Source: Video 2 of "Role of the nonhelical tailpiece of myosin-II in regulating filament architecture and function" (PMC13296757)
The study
The authors ask what the short nonhelical tailpiece (NHT) at the C terminus of the nonmuscle myosin-II heavy chain does, using purified myosins and human osteosarcoma U2OS cells that express full-length or NHT-truncated myosin-IIA.

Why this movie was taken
It is one of a set of live recordings comparing myosin-IIA variants after the ROCK inhibitor Y-27632, which reduces phosphorylation of the myosin regulatory light chain. The cells are MYH9-/- (myosin-IIA knockout) U2OS cells, also treated with siRNA against myosin-IIB for 72 h, expressing GFP-tagged myosin-IIA that lacks the NHT (GFP-NM-IIAΔNHT). Green is this GFP-myosin; the authors call linear arrays of it stress fiber-like structures. Y-27632 (10 µM) was added just after the first frame, so only 00:00 is before the drug. Single panel, spinning-disk confocal, one frame every 5 min, clock in hh:mm from 00:00 to 01:20. Scale bar 10 µm. Video 1 is the matching recording with full-length GFP-NM-IIA.

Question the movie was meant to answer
How does the distribution of myosin-IIA lacking its NHT, including in stress fiber-like structures, behave over time after ROCK inhibition?

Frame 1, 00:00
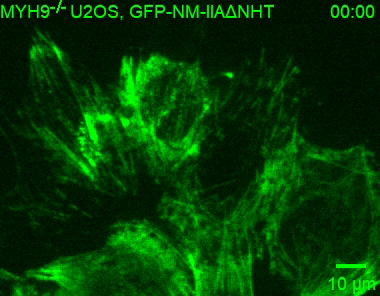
These osteosarcoma cells are holding themselves under tension with a myosin-IIA that lacks its C-terminal tailpiece, and before the drug that truncated motor is already heavily assembled. Myosin-II heavy chains pair through their coiled-coil tails, and the tails pack into short bipolar filaments whose heads pull on antiparallel actin, so rows of filaments make a stress fiber contractile. In other work, phosphorylation of the regulatory light chain, by ROCK among other kinases, unfolds the molecule, favours filament assembly and switches on the heads; unphosphorylated myosin tends to fold up and leave filaments [PMC13031461]. The tailpiece is thought to influence how tails pack and come apart.

Here GFP-NM-IIAΔNHT lies in long parallel arrays running through the cells and along concave edges. In the upper cell, dense bundles surround a darker central area, probably the nucleus, which short arrays cross. Some arrays are beaded, as expected for stacks of filaments spaced along actin, but the cell beside the upper one also carries a cluster of round spots next to its brightest bundle, which could be myosin aggregates or vesicles and cannot be a drug effect. With endogenous IIA knocked out and IIB depleted, the tagged protein is probably the main myosin-II, so the tailpiece is not needed to build these structures. Y-27632 now tests whether they can come apart once ROCK stops sustaining phosphorylation, or whether losing the tailpiece leaves filaments that persist.

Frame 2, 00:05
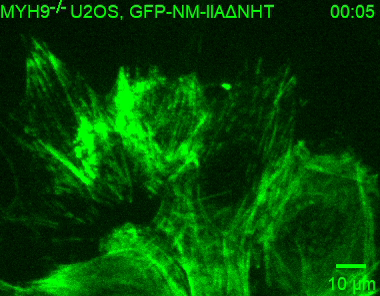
Five minutes into ROCK inhibition, the truncated myosin remains largely assembled. GFP-NM-IIAΔNHT still fills parallel arrays through the thin parts of the cells and along their edges, with no general shift to a diffuse cytoplasmic signal. Some phosphorylation probably persists, because the drug must enter, phosphatase must act on the light chains and other kinases such as MLCK may still work. Full-length myosin-IIA in the matching recording (Video 1) also keeps its arrays at 00:05, so this early persistence says nothing yet about the tailpiece.

Bundles on the flank of the upper cell and in its neighbour now look broader, brighter and nearly continuous, but every cell brightens, by about 15 to 35%, and full-length recordings brighten at the same step. The change is therefore probably one of imaging after drug addition rather than myosin gathering into those bundles. The upper cell's far margin has thinned, while short arrays still cross its probable nucleus as they did before the drug, so myosin has not yet left even this central region.

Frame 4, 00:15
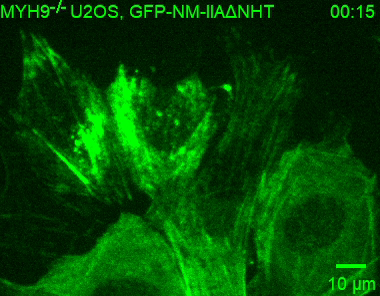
Part of the truncated myosin is now leaving its arrays, so losing the tailpiece does not lock every filament in place. In the lowest cell, the curved bundles and spots behind the margin have given way to a smooth cytoplasmic signal, mostly by 00:10. The large neighbouring cell hazes over at the same time, its cytoplasm filling in around a dark nucleus, and by 00:15 the dim cell has exchanged short beaded arrays for finer fibers in a haze. Light-chain dephosphorylation probably releases folded molecules or filaments too small to resolve; defocus could add haze, but sharp fibers remain nearby.

Release is incomplete and uneven, unlike full-length myosin-IIA in Video 1, which had become almost wholly smooth in most of its cells by 00:10. Here straight bundles persist along several cell edges, and the two brightest cells keep dense masses of GFP-NM-IIAΔNHT. In the upper cell, the short arrays crossing the centre have gone, leaving round spots that could be myosin aggregates or vesicles. Higher expression might favour retention there.

The lowest cell's margin has also advanced into the gap beside its neighbours, as expected if lower contractility lets actin-driven protrusion outpace retraction.

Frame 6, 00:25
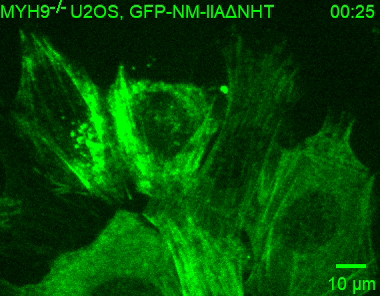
The truncated myosin is being redistributed more than released over these ten minutes. In the upper cell, the far margin had been nearly bare between two lobes; a thin edge spans the gap by 00:20, and by 00:25 a band of GFP-NM-IIAΔNHT runs along it, so myosin now surrounds the probable nucleus. In the cell beside it, part of the dense mass has become a narrower band along the edge facing its neighbour. Filaments may be carried to the periphery as slackened actin rearranges, or cytoplasm may simply have spread into the gap.

Disassembly still differs between cells. The lowest cell remains smooth while parallel bundles stay distinct in the cell next to it, which supports real filament loss there rather than defocus. The large neighbour recovers clearer arrays and loses some haze while its nucleus stays as dark against the cytoplasm as at 00:15. A change of focus alone explains that poorly, so some released myosin may have rejoined arrays there. Its upper margin has filled out into pointed extensions, consistent with protrusion under lowered contractility.

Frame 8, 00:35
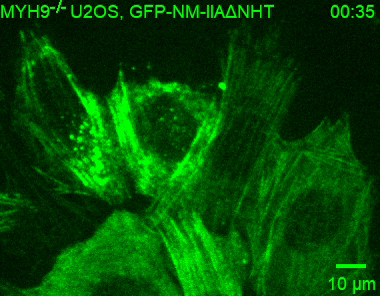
Thirty-five minutes into ROCK inhibition, the truncated myosin is still held in linear arrays, and some arrays look more ordered than before. Along the upper cell's far flank, GFP-NM-IIAΔNHT was blurred at 00:30, but by 00:35 it lies in straight bundles, with finer ones continuing below the cell where the signal had been smooth. The opposite dense mass has thinned into separate strands. Remaining filaments may be aligning on actin bundles still under some tension, perhaps with residual phosphorylation from other kinases. The large neighbour's arrays, including those across the base of its pointed extensions, stay clear through 00:30, so the flank's change is probably not a focus shift of the whole field, though a local one remains possible.

The cell beside the upper cell behaves differently: the lower part of its facing-edge band breaks into clumps and round spots, suggesting local bundle breakdown into aggregates rather than full release. Similar spots lay beside this bundle before the drug, so the clustering extends an existing state and may include vesicles. The lowest cell stays mostly smooth, with only faint striations.

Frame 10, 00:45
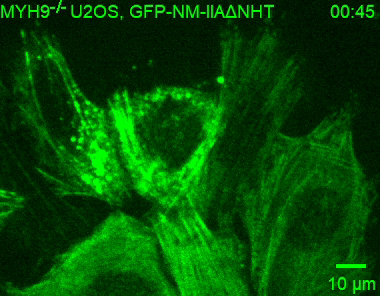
The truncated myosin is now collapsing out of linear bundles into spots and clumps in the cell beside the upper cell, extending the breakdown seen at 00:35. The upper part of its facing-edge band fragments first, by 00:40. By 00:45 round spots of GFP-NM-IIAΔNHT scatter there, while the signal lower down condenses into a compact bright mass. Filaments that lose their hold on slackening actin may cluster instead of dispersing, perhaps because tails without the tailpiece separate poorly, though this movie alone cannot assign that to the deletion. Some spots could be vesicles.

The upper cell changes more mildly. Its newer peripheral band becomes beaded and its far-flank strands merge into a less striated band, but the straight bundle facing its neighbour survives. Arrays also soften in the large neighbour and in the cell below, from either gradual release or a higher focal plane. The lowest cell's interior remains mostly smooth, but its bulging free margin has straightened and a faint streak of myosin lines it, an early hint that filaments may be gathering there again.

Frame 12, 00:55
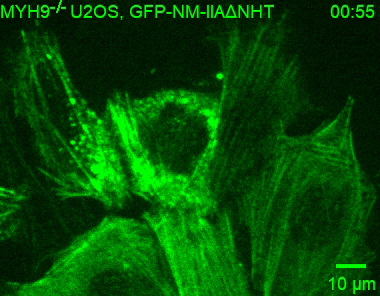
Nearly an hour into ROCK inhibition, much of the truncated myosin is still held in, or returning to, linear arrays, so the breakdown is local rather than general. GFP-NM-IIAΔNHT is resolved in fine parallel bundles across the dim cell behind the upper one, the large neighbour and the cell below. The streak along the lowest cell's margin is more distinct and fine striations appear behind it. Focus nearer the basal cortex could explain part of this, but the large neighbour's extension has also narrowed to a point between myosin-lined concave edges, a shape that suggests residual tension.

The upper cell keeps the bundle facing its neighbour, while its far-flank band narrows and the strands at its base give way to a granular mass. Filaments there have probably lost alignment without dispersing. In the cell beside it, clustering has not progressed: spots are no more numerous, the compact mass is looser, and thin straight fibers run alongside.

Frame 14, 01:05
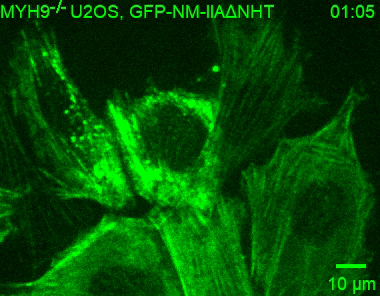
More than an hour into ROCK inhibition, the truncated myosin is consolidating in some bundles while nearby ones lose their order. In the upper cell, strands facing its neighbour merge into one dense strip of GFP-NM-IIAΔNHT, but the lower far-flank band loosens by 01:00 and is granular by 01:05. Filaments probably stay aligned where actin remains anchored and taut, and lose register where it slackens.

The lowest cell now concentrates myosin in a continuous bundle along its concave margin, more convincing evidence of array recovery than the faint striations at 00:55. Filaments may be gathering or reassembling there under residual phosphorylation, although focus could sharpen the bundle.

Cell outlines are also shifting: the large neighbour forms a lobe lined with arrays, a gap opens between it and the dim cell, and that cell extends a thin lateral projection. Protrusion and withdrawal therefore continue together. In the cell beside the upper one, spots and the dense mass persist while its thin fibers soften.

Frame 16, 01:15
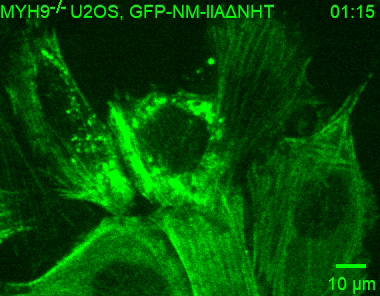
The truncated myosin is now clustering in the upper cell much as it did earlier in the cell beside it, while its most stable bundle holds. The GFP-NM-IIAΔNHT band over the nucleus becomes lumpy by 01:10, and by 01:15 it and the upper far flank have split into separate clumps and spots. The strip facing the neighbour stays continuous and narrows at its lower end, and part of the granular mass at the base gathers into a short oblique band. Filaments probably cluster where actin loses tension and stay aligned where it remains anchored, though some spots could be vesicles.

Arrays elsewhere persist: the lowest cell keeps its margin bundle, now thinner and smoother, which strengthens the case for real array recovery there. The large neighbour's extension lengthens into a thin spike with myosin bundles crossing at its base, and the gap beside the dim cell narrows. Protrusion and residual tension therefore still coexist late in ROCK inhibition.

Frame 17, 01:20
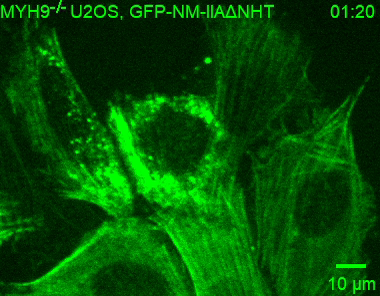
The truncated myosin ends the recording still mostly assembled after 80 minutes of ROCK inhibition, but its organization differs from cell to cell. In the upper cell, the strip facing its neighbour persists, while GFP-NM-IIAΔNHT at its lower end is now continuous with a clumped mass. The short oblique band at the base has broken into clumps, so it was not the start of a stable bundle. Clumps along the upper flank now form a more continuous granular rim, so their separation at 01:15 was not lasting either.

In the cell beside it, the last short bundle near the top fragments into spots, probably as local actin tension fails. Arrays at the base of the large neighbour's spike sharpen, and the lowest cell's margin bundle stands out more clearly than before against its smooth interior.

Losing the tailpiece therefore does not prevent rearrangement or partial release, yet many filaments persist. Full-length myosin-IIA in Video 1 behaves differently: its arrays were mostly gone by 00:10 and most of its cells are still smooth at 01:20. The tailpiece therefore probably helps filaments come apart once phosphorylation falls, although each recording shows only a few cells.

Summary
Myosin-IIA tails pack into bipolar filaments that pull on actin. In other work, ROCK sustains the light-chain phosphorylation that favours assembly and motor activity [PMC13031461]. Before Y-27632 (00:00), GFP-NM-IIAΔNHT already formed dense parallel arrays, so these cells assemble filaments without the tailpiece. At 00:05 most arrays remained. Between 00:05 and 00:15 the lowest cell lost its curved bundles to a smooth signal and advanced into the neighbouring gap, while the large neighbour and the dim cell became hazier, probably through partial filament release. The large neighbour regained clear arrays by 00:25 to 00:35. From 00:35 to 00:45, bundles in the bright cell beside the upper one broke into clumps and round spots, adding to spots present before the drug. The upper cell became granular around its nucleus later, while its strip facing that neighbour consolidated by 01:05 and lasted to 01:20. The lowest cell rebuilt a margin bundle, faint at 00:45, continuous by 01:05 and most distinct at 01:20. The large neighbour drew out a spike with myosin bundles across its base. Lower ROCK activity thus rearranged myosin without general dispersal, probably leaving residual tension.

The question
After ROCK inhibition, myosin-IIA lacking its tailpiece is partly released and extensively rearranged, but much of it stays in stress fiber-like structures for 80 minutes. Partial loss is clearest in the lowest cell between 00:05 and 00:15; conversion of bundles to spots shows at 00:45; persistent or recovered arrays show at 01:05 and 01:20. Full-length myosin-IIA in Video 1 still had arrays at 00:05 but became smooth in most cells by 00:10 and stayed so, and the recordings in wild-type cells (Videos 3 and 4) show the same contrast. The persistence therefore probably comes from losing the tailpiece. It is not proved here: brightness jumps and the field shifts at drug addition, responses vary among a few cells, and expression may differ. Untreated time courses, counts over many cells and measured light-chain phosphorylation are needed.

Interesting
1. The two brightest cells formed clumps and spots, while dimmer cells mostly kept fine arrays. One already had round spots before the drug, as did a truncated-myosin cell in Video 4 that also became strongly granular. High expression may promote clustering once actin slackens. Confidence is low to moderate, because few cells are visible and spots may be vesicles. Sort cells by GFP level, and image actin, a myosin head label and lysosomal markers.

2. The lowest cell regained a margin bundle by 01:05 with the drug presumably still present, as its bulging edge straightened. In fibroblasts, peripheral stress fibers resist Y-27632 better than central ones, because MLCK and related kinases can serve them [PMC7415145]. Myosin may reassemble where such kinases or edge tension sustain it. I am moderately sure of the bundle, unsure of the mechanism. Take z-stacks, stain phosphorylated light chain and add an MLCK inhibitor.

3. The large neighbour's extension narrowed into a spike by 01:20, with myosin-lined concave edges and bundles across its base. Retained contractility may shape protrusions between adhesions. The shape change is clear, its cause a guess. Label paxillin, measure traction, cut the edge bundles by laser, and compare with full-length myosin.

